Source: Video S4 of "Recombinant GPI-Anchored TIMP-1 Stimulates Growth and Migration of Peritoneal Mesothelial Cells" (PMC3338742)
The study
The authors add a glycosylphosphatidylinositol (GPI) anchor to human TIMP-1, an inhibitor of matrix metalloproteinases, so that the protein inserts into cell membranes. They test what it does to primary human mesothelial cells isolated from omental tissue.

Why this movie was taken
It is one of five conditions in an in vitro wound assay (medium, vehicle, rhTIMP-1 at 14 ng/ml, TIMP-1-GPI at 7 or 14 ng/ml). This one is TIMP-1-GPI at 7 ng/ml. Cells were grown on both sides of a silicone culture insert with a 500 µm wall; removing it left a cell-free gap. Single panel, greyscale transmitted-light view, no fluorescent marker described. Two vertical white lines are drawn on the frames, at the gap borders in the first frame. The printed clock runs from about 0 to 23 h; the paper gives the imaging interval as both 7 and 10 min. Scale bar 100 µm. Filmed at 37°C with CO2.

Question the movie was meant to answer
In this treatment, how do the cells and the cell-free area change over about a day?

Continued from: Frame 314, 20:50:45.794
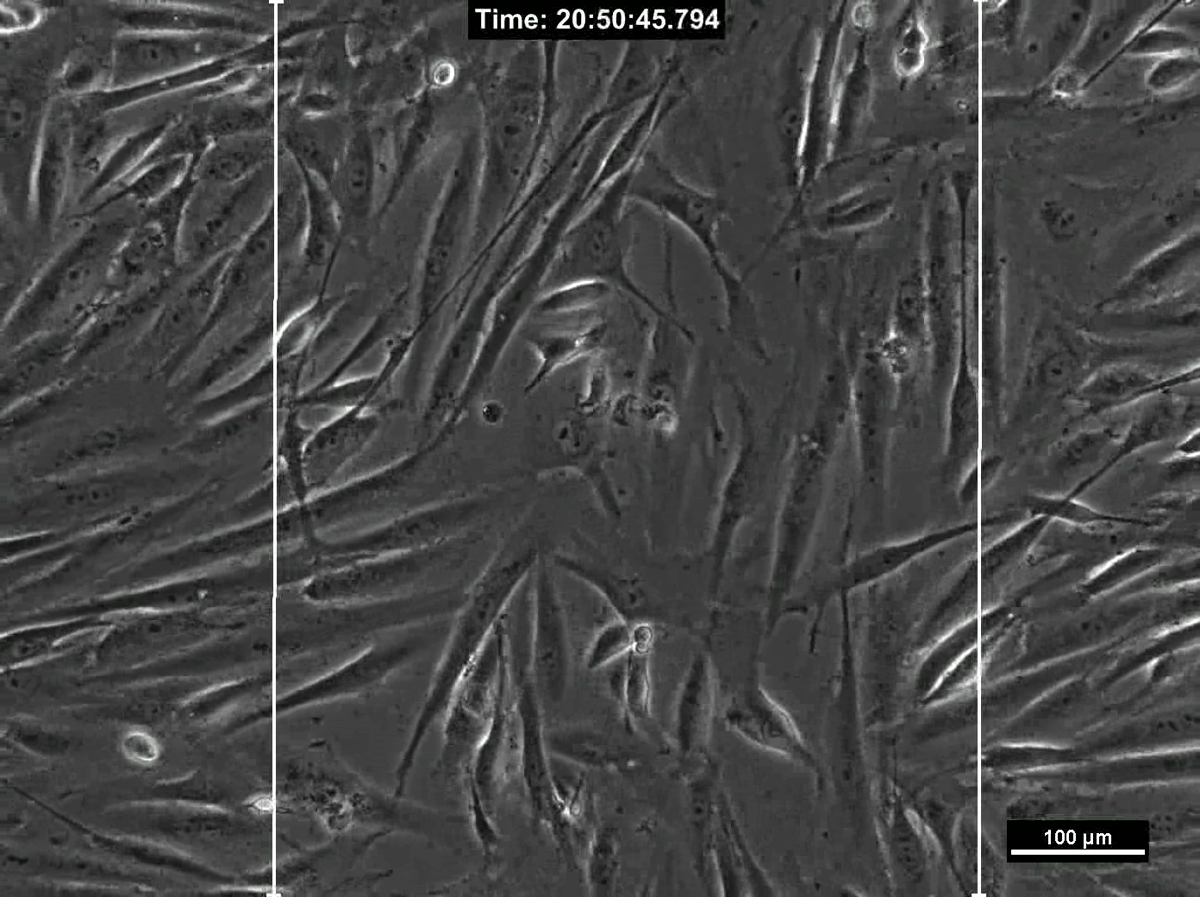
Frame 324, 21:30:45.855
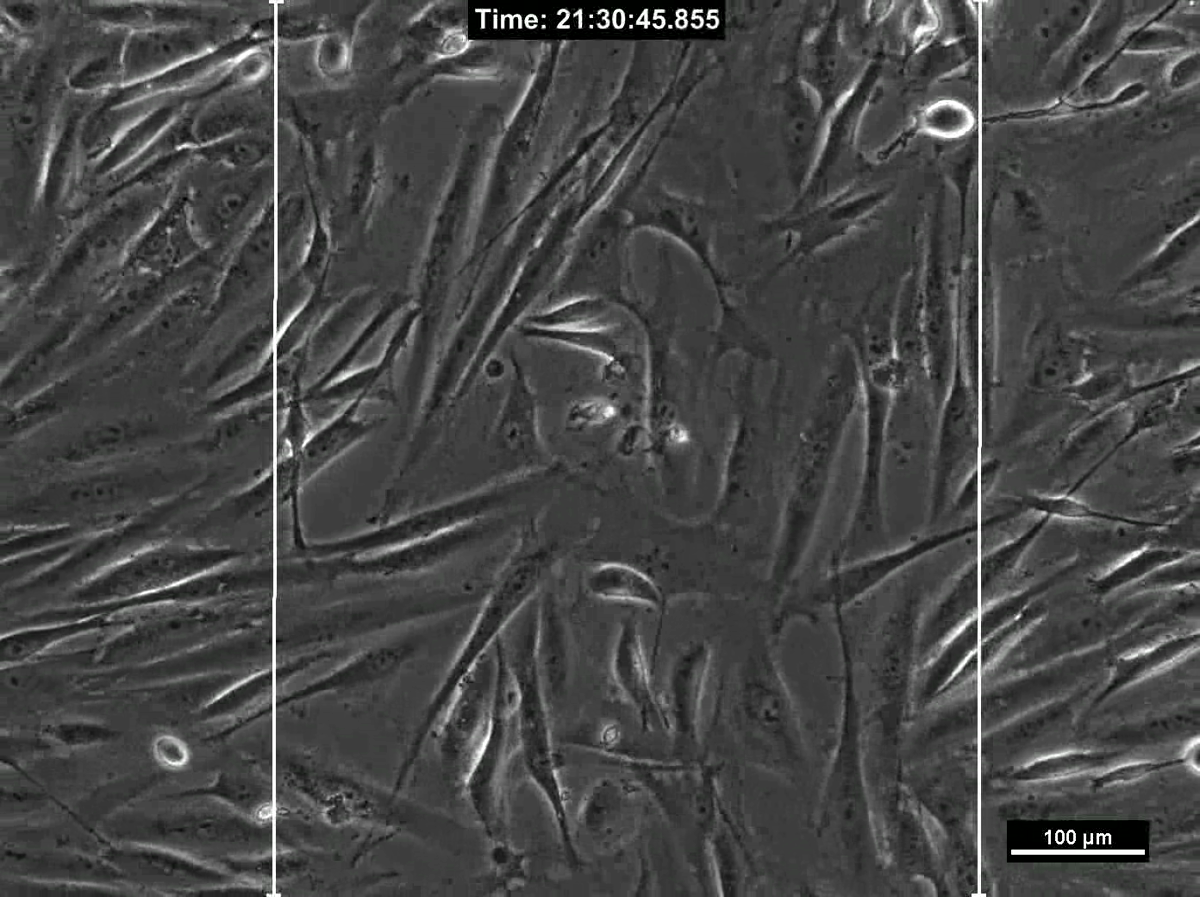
The gap is still being rearranged by quick recoil and slower respreading. By 21:00, a long cell reaching inward from the left border had pulled out of the gap, exposing a roughly triangular patch about 80-100 µm across. A bright bulb with a tail appeared just behind that border at the same time and flattened by 21:10. It was probably the recoiled body, so rounding here need not mean mitosis.

Loss of grip is reversible: the lower right cell that had snapped into a spindle spread again until its nucleus showed. Near the middle, a spindle pushed out a broad, thin lamella with a curved edge, covering surface without moving its body far. Just below, another flat cell drew into a compact crescent, offsetting that gain.

At the upper right, a cell stretched across the border contracted into a bright ball still tethered by thin processes. Mitotic rounding and detachment both fit. I cannot trace the presumed daughters nearby clearly, so that division remains unconfirmed.

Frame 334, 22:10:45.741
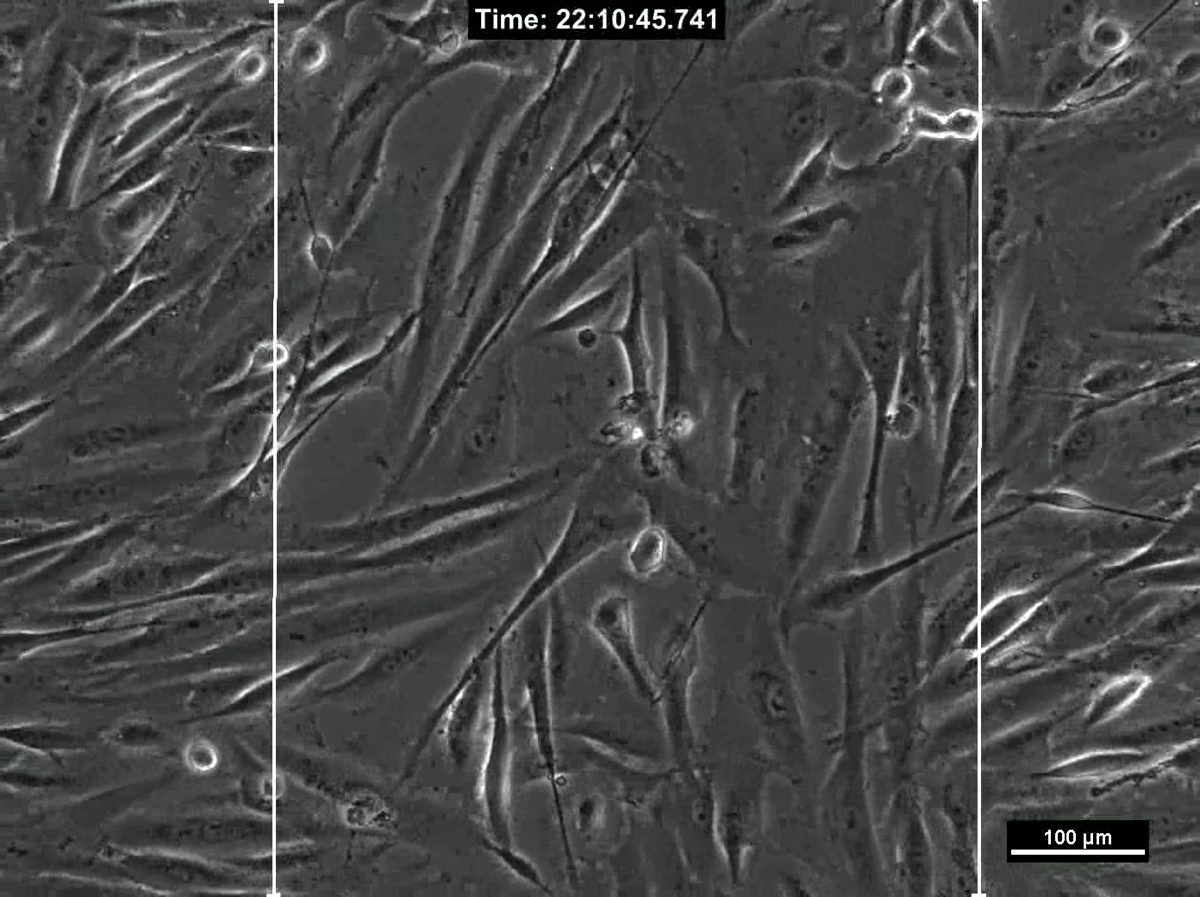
Cells in the gap are still trading spread area for contraction, so net closure remains small. The broad, thin sheet with a curved edge near the middle largely held: its edge faded and drew back only about 15-20 µm by 22:10, while narrow spindles formed along its left side, so its adhesions probably resist even as neighbours contract. To its left, a tapered cell flattened by 21:50 until its nucleus showed and its margins almost vanished. Such thin cells mean visible bodies overstate the bare area.

At the left border, a long strand lost its lower end between 22:00 and 22:10 while a bright round body appeared near its top, consistent with another recoil. The patch beside it stays open.

At the upper right, the tethered ball stayed single until 21:50, then became two similar, joined bodies by 22:00, favouring cytokinesis over simple detachment, though respreading daughters are needed. The compact crescent in the middle also rounded by 22:00, but is already less regular, so mitosis and loosening remain possible.

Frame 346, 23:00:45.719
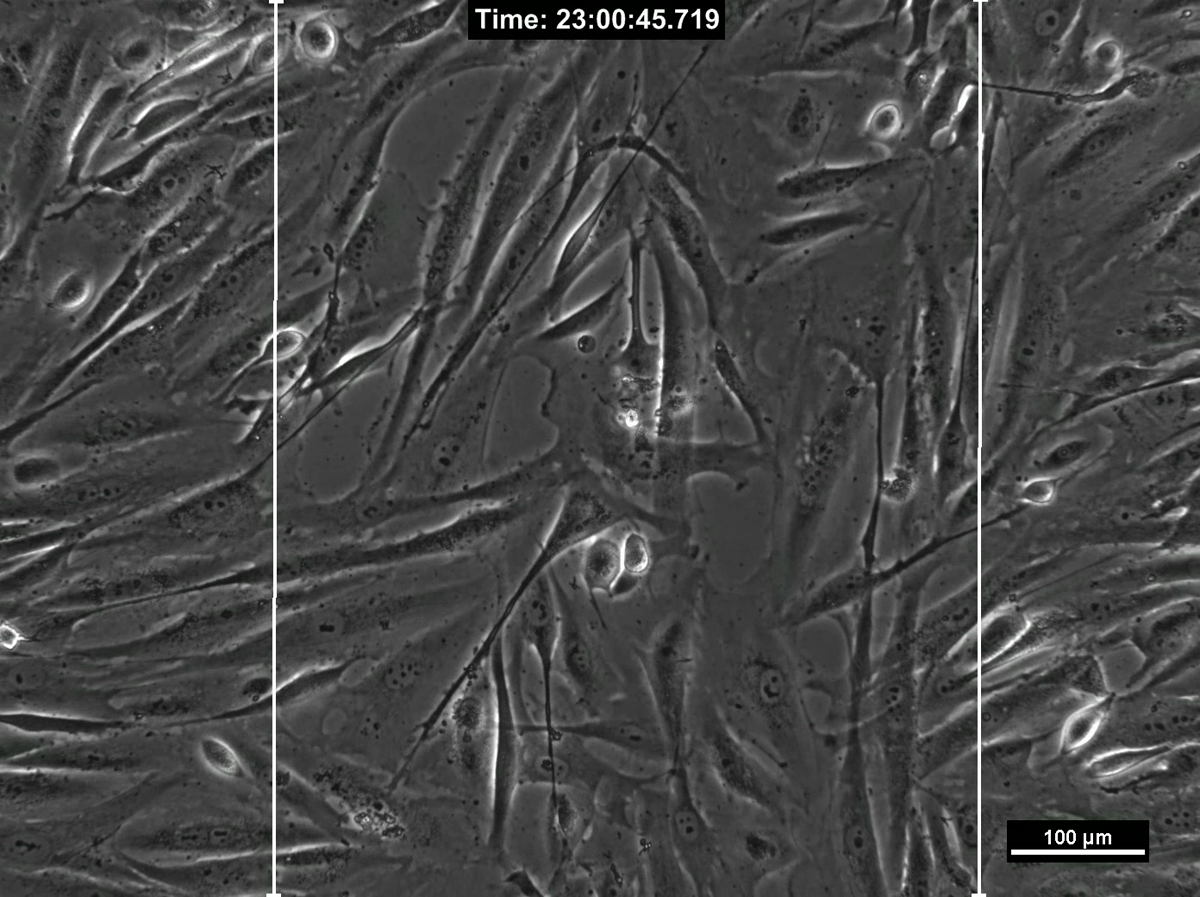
At about 23 h the cells have repopulated most of the gap but not sealed it. Thin lamellae, easier to see in this sharper frame, outline separate bare islands, mostly about 50-90 µm across, with a longer one in the upper left. Body-to-body distances therefore overstated the open area. Near the middle, a flat cell spread across the gap below the bright granular cluster from about 22:50, adding cover, while a spindle beyond the right border recoiled into a small bright bulb.

The rounded former crescent cell now has a partner, but no division produced it: a separate tadpole-shaped cell moved up beside it, withdrew its tail by 22:50 and rounded. Paired bodies alone are thus weak evidence of mitosis. The joined pair at the upper right is stronger evidence: its two parts drew together by 22:20, showed as two overlapping cells from 22:30, and by 22:50-23:00 had flattened into two elongated cells lying side by side, as respreading daughters would.

Migration and reshaping explain most of the cover. Whether TIMP-1-GPI at this dose altered them needs the control movies.

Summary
Mesothelial cells refill a bare gap by extending lamellipodia, gripping the surface and pulling their bodies forward, probably through actin and myosin forces. At 0:00 two mixed sheets of flat and spindle-shaped cells faced a nearly empty gap of about 500 µm. The left border cells advanced first; the right side had nearly caught up by about 7:50. Until roughly 8-9 h the fronts moved in as loosely linked individuals, with processes probing far ahead of slow bodies. From 11 to 16 h cells crossed singly, others entered from beyond the filmed edges (one, from above, crossed to the right edge by 13:00), and the space filled from within. After about 17 h new spreading was largely offset by recoil, so gains were small. At 23:00 spread cells and thin lamellae covered most of the gap, leaving separate bare islands. I count six probable divisions (9:30, 13:30, 15:00, 17:50, 20:40, 22:00), in the sheets or close to a border and all after the fronts had set off, so migration and reshaping explain most of the cover. How TIMP-1-GPI acts on these steps is not visible here.

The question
With 7 ng/ml TIMP-1-GPI, the cells migrate in from both sides and shrink the cell-free area from a continuous strip to scattered islands. By surface texture, about 57% of the starting gap was still bare at 7 h, 30% at 10:50, 17% at 14:10 and 3-7% after 20 h; thin lamellae can be counted as bare, so these are rough upper values.

The companion movies suggest a difference. In the medium and vehicle fields the bare fraction falls at a similar pace for about 7 h (to 53-57%), then stalls, ending near 49% and 46%, with cells drawn up into star shapes and bright balls. TIMP-1-GPI at 14 ng/ml closes like this movie, to about 1%. The rhTIMP-1 field started with a gap only about 260 µm wide, fell to about 13%, then reopened to about 27%. So treatment goes with continued closure after the first hours, not with a faster start. This is one field per condition, with unequal gaps and starting health, so it is an association.

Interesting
Long processes crossed much of the gap but often withdrew (7:50, 17:20), which could mean that adhesion, rather than protrusion, limits advance. The withdrawals are clear; the cause is a guess. Imaging paxillin and varying the matrix coating would test it.

The left sheet changed from mixed orientations at 0:00 to parallel arrays by 16:20, and its lower part crossed the former border as aligned streams by 20:00-23:00. I am fairly sure of the alignment. It could reflect contact guidance or crowding, and guide followers inward. Different seeding densities and N-cadherin blockade could separate these.

Bright rounded cells are far fewer here (mostly 1-7 per field at any time) than in the medium (about 4-16) or vehicle (about 11-27) movies, although one spiked cell near the right edge probably died between 17:00 and 21:00. TIMP-1-GPI may therefore help cells stay spread or alive, either by sparing adhesion proteins and matrix from metalloproteinases or through survival signalling, which TIMP-1 can trigger in other cells via CD63 (PMC8431149). Neither is shown here, and the vehicle field already had more rounded cells at the start. Annexin V, labelled histone and a TIMP-1-GPI mutant that cannot inhibit metalloproteinases, in replicate fields, would separate them.

